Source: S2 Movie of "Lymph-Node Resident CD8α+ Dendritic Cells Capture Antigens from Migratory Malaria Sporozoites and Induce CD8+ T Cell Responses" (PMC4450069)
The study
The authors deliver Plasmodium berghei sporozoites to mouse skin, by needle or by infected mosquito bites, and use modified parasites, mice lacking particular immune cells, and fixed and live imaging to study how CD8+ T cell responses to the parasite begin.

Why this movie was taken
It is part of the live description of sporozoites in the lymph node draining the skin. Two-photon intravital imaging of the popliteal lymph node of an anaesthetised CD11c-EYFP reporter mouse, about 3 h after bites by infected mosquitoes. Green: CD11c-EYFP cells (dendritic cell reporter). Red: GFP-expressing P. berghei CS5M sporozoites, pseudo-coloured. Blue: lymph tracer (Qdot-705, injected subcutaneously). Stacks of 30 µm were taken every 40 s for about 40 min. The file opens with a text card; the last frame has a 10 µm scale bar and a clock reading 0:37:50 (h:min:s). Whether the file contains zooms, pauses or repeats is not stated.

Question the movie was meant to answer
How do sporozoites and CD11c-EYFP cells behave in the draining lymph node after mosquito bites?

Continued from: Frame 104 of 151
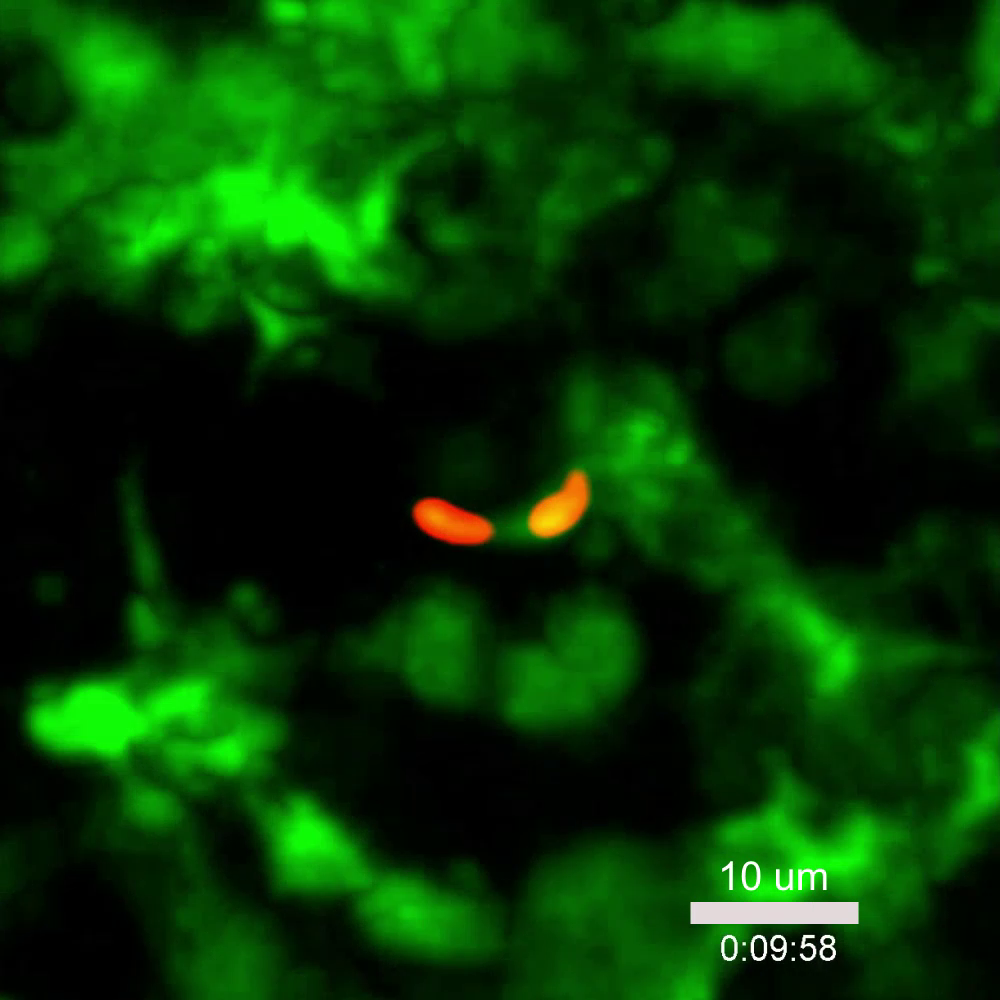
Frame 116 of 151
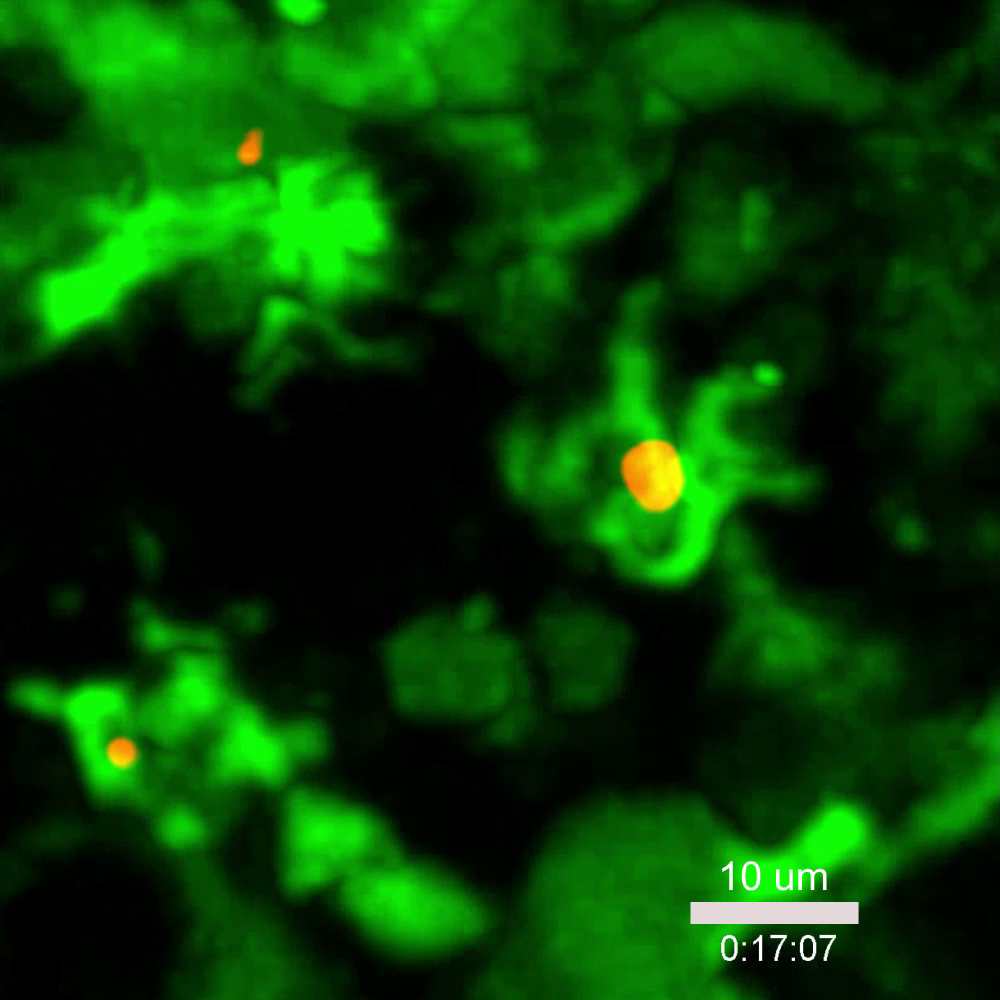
The CD11c-EYFP cell draws the sporozoite in end-first, and the parasite does not break. The held end moves into the cell body by 0:12:22, and the free end follows about 5 µm over roughly 3.5 minutes. At 0:13:34 the two halves form one continuous body, so the dim middle was probably hidden by depth or signal separation. The remaining 6 µm tail is gone by 0:14:45, leaving a body about 4 µm across that stays within the cell outline.

Slow intake and a fast finish fit a phagocytic cup advancing along the parasite and then folding it inside; active entry is still possible, though this is far slower than gliding.

From 0:14:45, as the tail disappears, an EYFP rim encloses a dark, rounded space beside the parasite, possibly a vacuole or a curled membrane fold. By 0:17:07 the cell has put out several processes, so it stays dynamic after uptake. Brief spots over other EYFP cells also register in the tracer channel of the wider view, unlike the parasite, so they are probably detector noise or autofluorescence rather than parasite fragments.

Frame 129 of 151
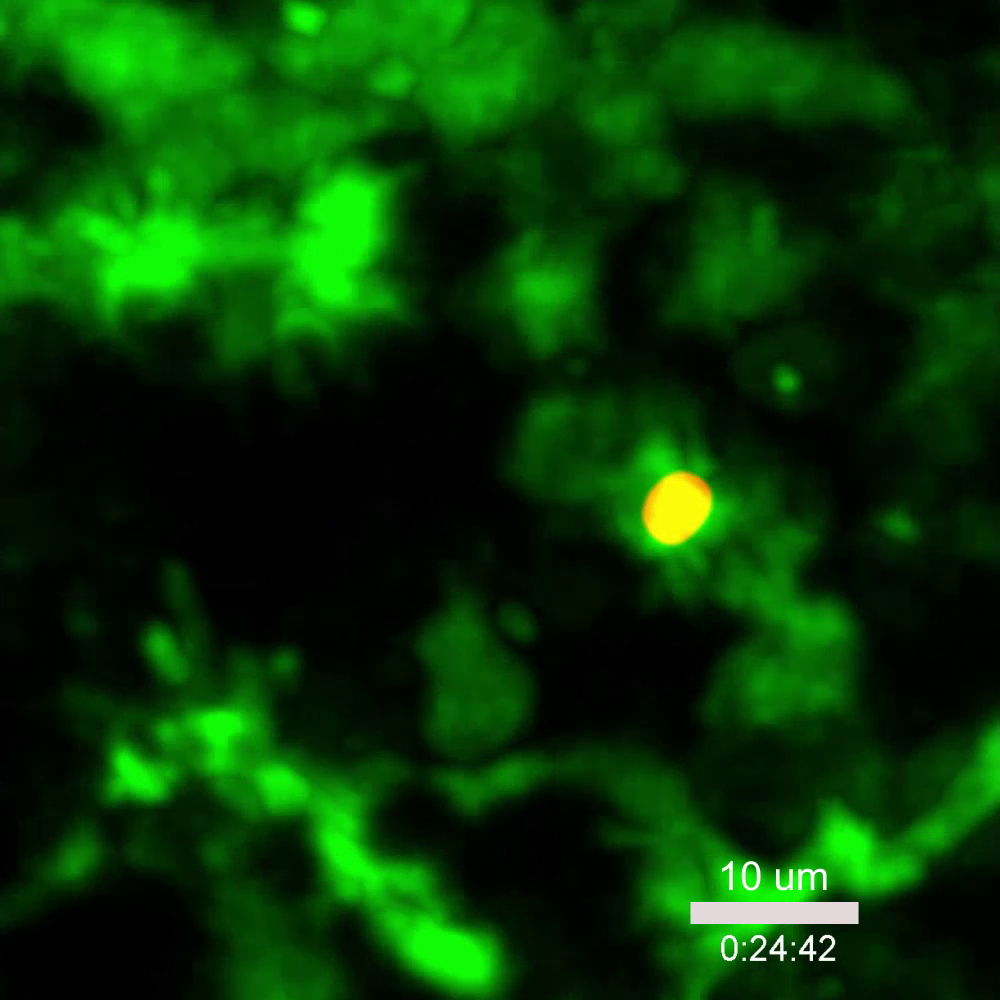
The CD11c-EYFP cell pulls in its processes and packs its body around the sporozoite, as expected after engulfment is complete. The dark space beside the parasite, in place for about three minutes, narrows and is filled with EYFP by 0:18:43, so it was more likely a closing membrane fold or a short-lived macropinosome than a lasting vacuole. That side becomes a bright mass by 0:19:32, and the long processes shrink to short frills by 0:22:19. EYFP then overlaps the parasite from that side inward until it covers nearly all of it at 0:24:42. The early one-sided overlap fits host cytoplasm closing over it; spillover from the now concentrated GFP could add to the later, complete overlap.

The parasite stays about 4 µm across and moves only 2–3 µm with its host, with no sign of breakdown yet. A bump at 0:23:30 comes with a brief shift of the whole field and is gone by the next scan, so it is a movement effect rather than a flex.

A neighbouring EYFP cell stretches toward the host from 0:21:07, overlaps its edge at 0:23:30, then withdraws, which resembles probing.

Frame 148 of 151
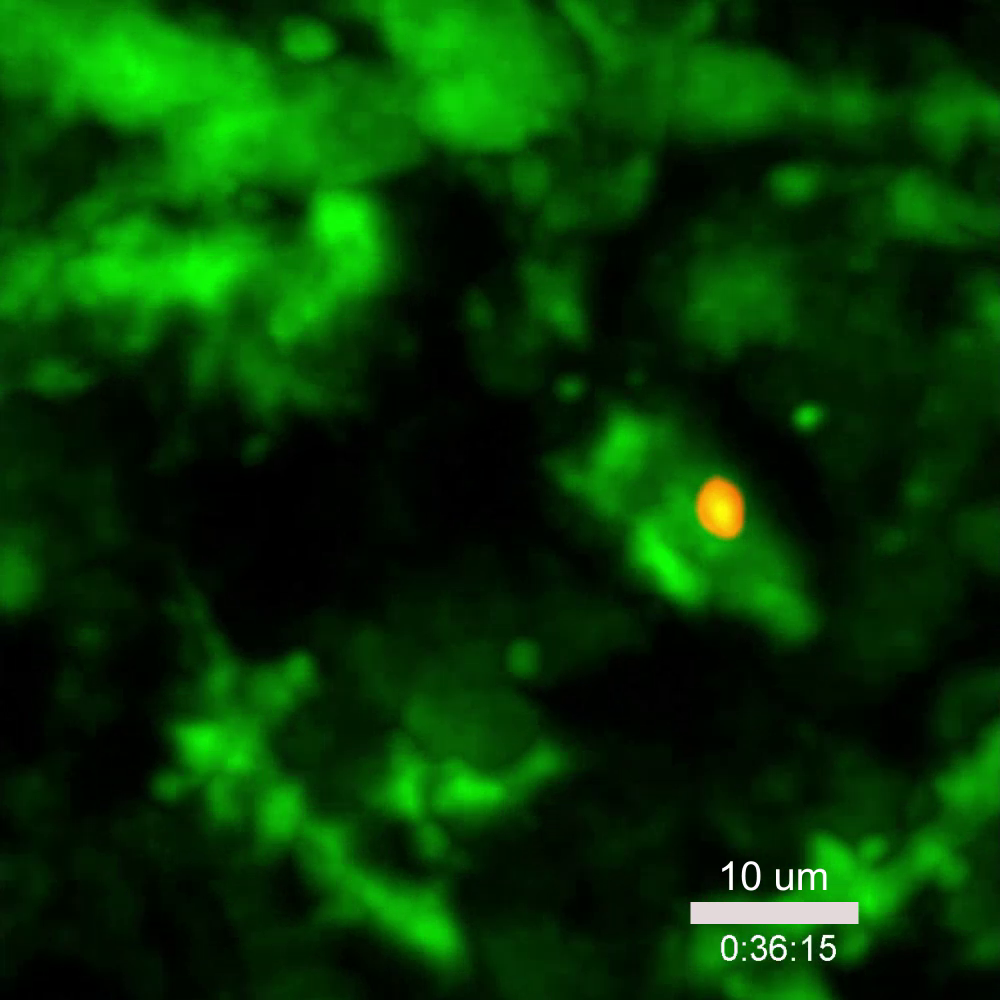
The CD11c-EYFP cell keeps the sporozoite inside its outline, and the parasite's GFP body holds its size for most of this period. It looks larger and briefly two-lobed at 0:28:17, when it jumps about 2 µm and returns by the next scan, so movement during the scan probably doubles it. From 0:29 to 0:35:27 it covers about 10–11 µm², roughly the same as at 0:21, and it drops to about 8 µm² only at 0:36:15. Breakdown is therefore not yet evident over these minutes, or is too slow to see, as expected for a tough parasite newly confined in a phagosome; its death remains unproven.

EYFP overlap retreats to the parasite's brightest centre as the host spreads, so what remains may be mostly GFP spillover. The host first stretches into a long spindle, then shortens to about 19 µm with the parasite off-centre, moving only 2–3 µm: it remodels its shape without migrating away.

Nearby, anchored CD11c cells push thin, veil-like processes into the gap from about 0:25:30 and later shorten them, resembling probing. A compact spot at 0:32:40 appears once and is bright in the tracer channel too, unlike the parasite, so it is not a second parasite.

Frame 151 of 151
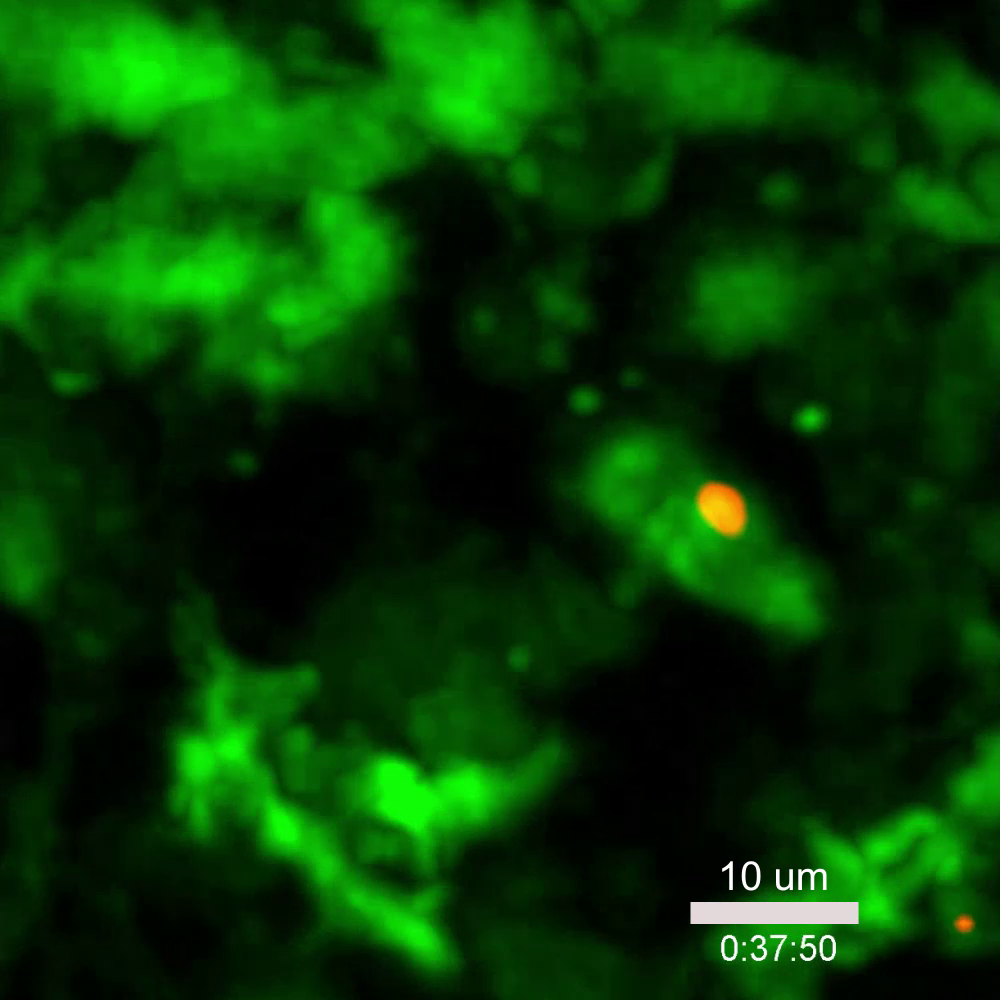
The CD11c-EYFP cell still holds the sporozoite off-centre as the recording ends, about 23 minutes after its tail disappeared, and the parasite's GFP body is now shrinking. It is a smooth body of roughly 2.5–3 by 3.5 µm, covering about 7 µm² against 10–11 µm² for most of the previous minutes. It shifts less than 1 µm and shows no sign of unfolding or escape. The host and neighbouring cells keep their EYFP, so a general loss of focus is unlikely. This best fits phagosomal confinement with the start of breakdown, though a turning parasite could look smaller, and viability, acidification and antigen presentation were not measured. This view ends before the abrupt shrinkage to about 2 µm noted by 0:38:37, so it cannot confirm that late drop.

The host remains active: a short ruffle projects from its flank at 0:36:38 and is gone by 0:37:26, leaving a smoother, roughly 19 µm body. A neighbouring CD11c cell reaches about 5 µm farther out at 0:36:38, then withdraws while its body becomes brighter and more compact, again resembling local probing. It curves against a dim, rounded cell about 8 µm wide, possibly a lymphocyte. The roughly 1 µm GFP-channel spot at 0:37:50 appears only once, so it is not evidence of a second parasite.

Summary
Lymph carries antigen and some parasites into the node, where CD11c-expressing phagocytes sample them. About three hours after the bites, one intact sporozoite lies roughly 100 µm beyond the main edge of the tracer-filled sinus, in a gap in the CD11c-EYFP network; how it got there was not seen. It flexes and shifts only a few micrometres, far less than a gliding parasite. A faint tracer patch lies beside it from the start. A CD11c-EYFP cell comes into view over that patch by about 0:04 and holds one end of the parasite by 0:06:23. That end enters the cell body by 0:12:22, and the tail is gone by 0:14:45, leaving a compact body about 4 µm across. This sequence, seen first in the wide view and again in a magnified replay of the same recording, best fits end-first phagocytosis by an anchored cell that had probably already taken up lymph tracer. The host then changes shape with little migration. The parasite's GFP body holds its size until about 0:36 and then shrinks, to about 2.5 by 3.5 µm by 0:37:50 and about 2 µm in the single last wide view. Phagosomal breakdown is likely. Elsewhere, CD11c-EYFP cells mostly stay anchored and extend or retract processes.

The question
The movie answers this partly. It clearly shows that a sporozoite can reach the node, and that this one flexes without travelling far, then becomes compact and stays with a CD11c-EYFP cell (frames 21–55; enlarged in 87–116). Frames 104 and 116 best show end-first contact and apparent engulfment; frames 129–151 show lasting association and late shrinkage. CD11c-EYFP cells probe and remodel locally more than they migrate. Internalisation is strongly suggested but unproven without depth views. One followed parasite cannot show how often this happens: in the paper's companion movie, five hours after needle inoculation, a sporozoite beside a bright CD11c-EYFP cell keeps its slender shape for more than half an hour. The movie does not test parasite death, the host's exact identity or CD8+ T cell priming.

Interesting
1. The sporozoite goes in end-first, slowly and then quickly. This could reflect a phagocytic cup advancing along a stiff, curved cell that then folds inside, or active parasite entry. I am moderately confident of the sequence, not of the mechanism. Faster imaging with membrane and actin reporters, comparing live with immobilised sporozoites, would separate these.

2. The tracer patch beside the parasite stays put while the parasite is drawn into it, and it later lies within the host's outline. The captor may be a resident cell that samples lymph rather than one that crawled in from afar; a tracer-filled channel beneath it could look alike. Confidence is moderate. Depth views with dendritic-cell and macrophage markers would tell.

3. GFP persists about 23 minutes after the tail disappears, with little loss for the first 20, and the host hardly moves. Slow degradation could prolong antigen supply, with the host presenting in place. Persistence is well supported; its meaning is a guess. Acid-stable and acid-sensitive parasite reporters, a viability marker and labelled specific CD8+ T cells followed for hours would test it.

